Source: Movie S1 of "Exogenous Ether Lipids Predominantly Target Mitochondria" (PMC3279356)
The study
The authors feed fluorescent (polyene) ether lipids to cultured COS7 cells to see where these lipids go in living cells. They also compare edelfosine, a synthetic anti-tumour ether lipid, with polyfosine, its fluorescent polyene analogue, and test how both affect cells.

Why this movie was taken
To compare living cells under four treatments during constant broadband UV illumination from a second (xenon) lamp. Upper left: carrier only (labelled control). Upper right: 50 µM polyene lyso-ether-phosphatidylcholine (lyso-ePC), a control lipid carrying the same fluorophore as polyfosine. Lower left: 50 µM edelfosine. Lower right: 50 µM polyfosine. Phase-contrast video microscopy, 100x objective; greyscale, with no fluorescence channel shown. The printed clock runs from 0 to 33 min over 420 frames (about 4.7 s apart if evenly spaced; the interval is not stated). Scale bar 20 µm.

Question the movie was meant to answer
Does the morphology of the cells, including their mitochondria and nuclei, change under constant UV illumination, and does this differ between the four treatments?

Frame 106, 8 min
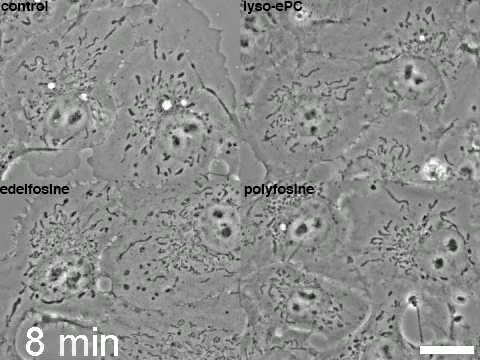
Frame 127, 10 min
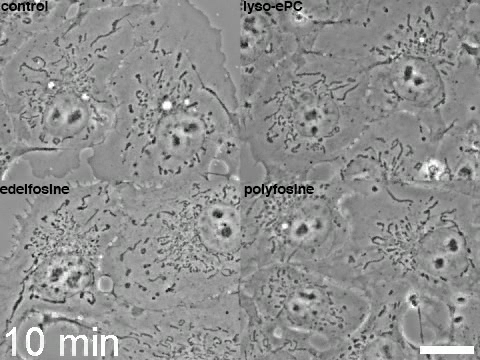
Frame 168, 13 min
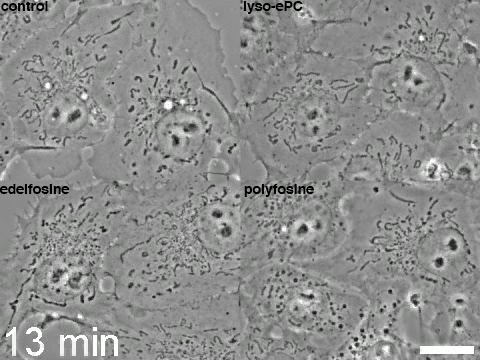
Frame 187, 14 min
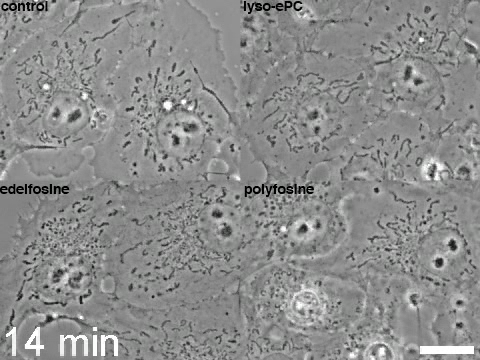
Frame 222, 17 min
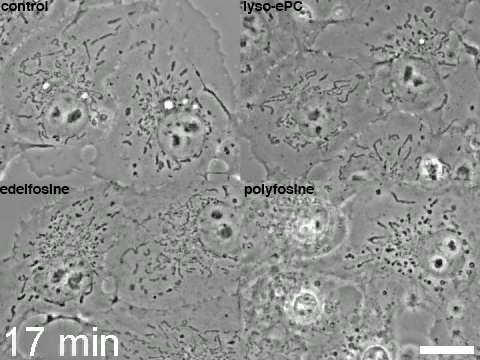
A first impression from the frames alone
Nucleolar fading precedes or accompanies mitochondrial clearing. Seen: in the lower-edge cell the nucleolus fades at about 10 to 12 min and the nuclear interior brightens while mitochondria are still dense; in the lower-left cell a nucleolus fades over the half minute before clearing. Established: nucleoli are condensates sensitive to ionic strength, ATP and transcription. Inference: an ion change or membrane leak may reach the nucleus before mitochondria fail, or excited polyfosine may damage nuclear membranes directly. The lower-edge cell is only partly in view and a focus change could contribute.

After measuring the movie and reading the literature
Nucleoli fade one by one in dying cells
In all four followed cells killed by ultraviolet light plus a fluorescent anti-tumour lipid, one dark nucleolus shrinks and fades within a few minutes while another in the same nucleus is still dark, but this comes before the mitochondria clear in only two of the four cells, so it is not a fixed first step.

The cause cannot be tested here, and the proposed order fails as a rule. Nucleolar half-loss comes before mitochondrial clearing in 2 of 4 polyfosine cells, with it in 1 and after it in 1; it comes before mitochondrial darkening in only 1 of 4. Eighteen analysis settings give the same order relative to clearing.

The fading itself is real. All four polyfosine nuclei that could be followed lose a conspicuous nucleolus, whereas none of twelve nucleoli in six nuclei under carrier, lyso-ePC or edelfosine does. The nucleolus shrinks as it pales, unlike a simulated blur. The real defocus event I had hoped to use was a brightness disturbance, so a local tilt of the nucleus stays possible.

In the lower-edge cell the nucleolus is half gone about 100 s before mitochondria clear. In the lower-left cell the lead is about 40 s. In the right cell the two coincide, and in the upper-left cell mitochondria clear 10-20 s earlier. Both organelles therefore change in one short terminal episode.

The more interesting detail is that nucleoli of one nucleus fail at different times. A neighbour is still dark when the first is half lost in 4 of 4 nuclei, one of them seen whole only in Fig. 10D. Lasting survival is limited to 2 of 4, the right and upper-left nuclei. In the lower-left nucleus the other two nucleoli follow within minutes, and in the lower-edge nucleus the partner is pale by 17 min in the figure. Staggered loss could reflect differing sensitivity; lasting survival hints at something local.

The likely setting, about 50%, is photosensitised damage to several membranes. Polyfosine also marks nuclear envelope, ER and plasma membrane, and another photosensitiser brings mitochondrial depolarisation and dye entry within three minutes. ATP loss fits poorly, since it is reported to raise nucleolar refractive index. A bright space that covers or displaces a nucleolus is a serious rival, about 30%: bright spots appear in 2 of 4 nuclei, and UVC-treated COS7 cells form one nuclear bubble each.

The paper describes mitochondrial disintegration followed by nuclear condensation. Its text was not found to mention nucleoli, although Fig. 10D shows the change. What is left as new is a small one: staggered nucleolar fading in four photodamaged cells from one movie. Tagged nucleolar protein with permeability and potential dyes, filmed through focus, would decide it.

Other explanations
1. A bright nuclear vacuole or bubble covers or displaces one nucleolus (30%, raised after the extra figure check). For: bright spots at or beside the fading nucleolus in the lower-edge and right nuclei (2 of 4), and a compact bright body in the lower-edge nucleus at 17 min in Fig. 10D; UVC-treated COS7 form one nuclear bubble each, before dye entry, and nucleoli enter it (PMC4480731). Against: right and upper-left nucleoli dim before a distinct spot is seen; no bubble is expelled.
2. Local focus or tilt of the nucleus (12%). For: nuclei round up, and phase contrast can invert out of focus (established knowledge); no z-stack and no valid real defocus control. Against: area shrinks; neighbours remain sharp.
3. ATP loss or transcription stop dissolving nucleoli (4%). Against: both raise nucleolar refractive index in HeLa cells (PMC6679011), and loss is staggered.
4. Ion change reaching the nucleus before mitochondria fail, as a rule (4%). For: the lower-edge cell. Against: half-loss precedes mitochondrial darkening in 1 of 4 and clearing in 2 of 4.

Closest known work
Nearest opened: PMC4480731. Same: COS7 cells, UV, one local nuclear event per cell, nucleoli involved. Differs: UVC with or without cold shock, no photosensitiser, expelled bubble, 10 min to 2 h, no mitochondrial clearing in passages read. Left as new: staggered fading of individual nucleoli next to mitochondrial clearing under photosensitised damage, in 4 cells.
PMC2939899 (opened): same fast multi-membrane photodamage; nucleoli not mentioned in passages read, nuclei said to retain shape.
PMC6679011 (opened): nucleolar refractive index under ATP depletion, actinomycin D and osmotic change; no cell death or light.
PMC4284736 (opened): photodynamic regulated necrosis with a new nuclear morphology; no match for nucleoli.
PMC5133708 (not opened, abstract only): nucleolar oxidation releases nucleophosmin.

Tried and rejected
Fixed order with the nucleolus first: rejected, 2 of 4 before clearing and 1 of 4 before darkening, over 18 settings. Lasting survival of a neighbour as a rule: narrowed to 2 of 4. Global focus change, duplicates and splices in the polyfosine panel: rejected. Real defocus control in the lyso-ePC panel: not valid, a brightness disturbance. Post-fade contrast recovery: tracker hopping. Dark spot at the lower-edge nucleus as its partner: not usable, depth only about 21 before fading. Ten searches found no report of single-nucleolus loss during photodamage; that is weak evidence of absence.

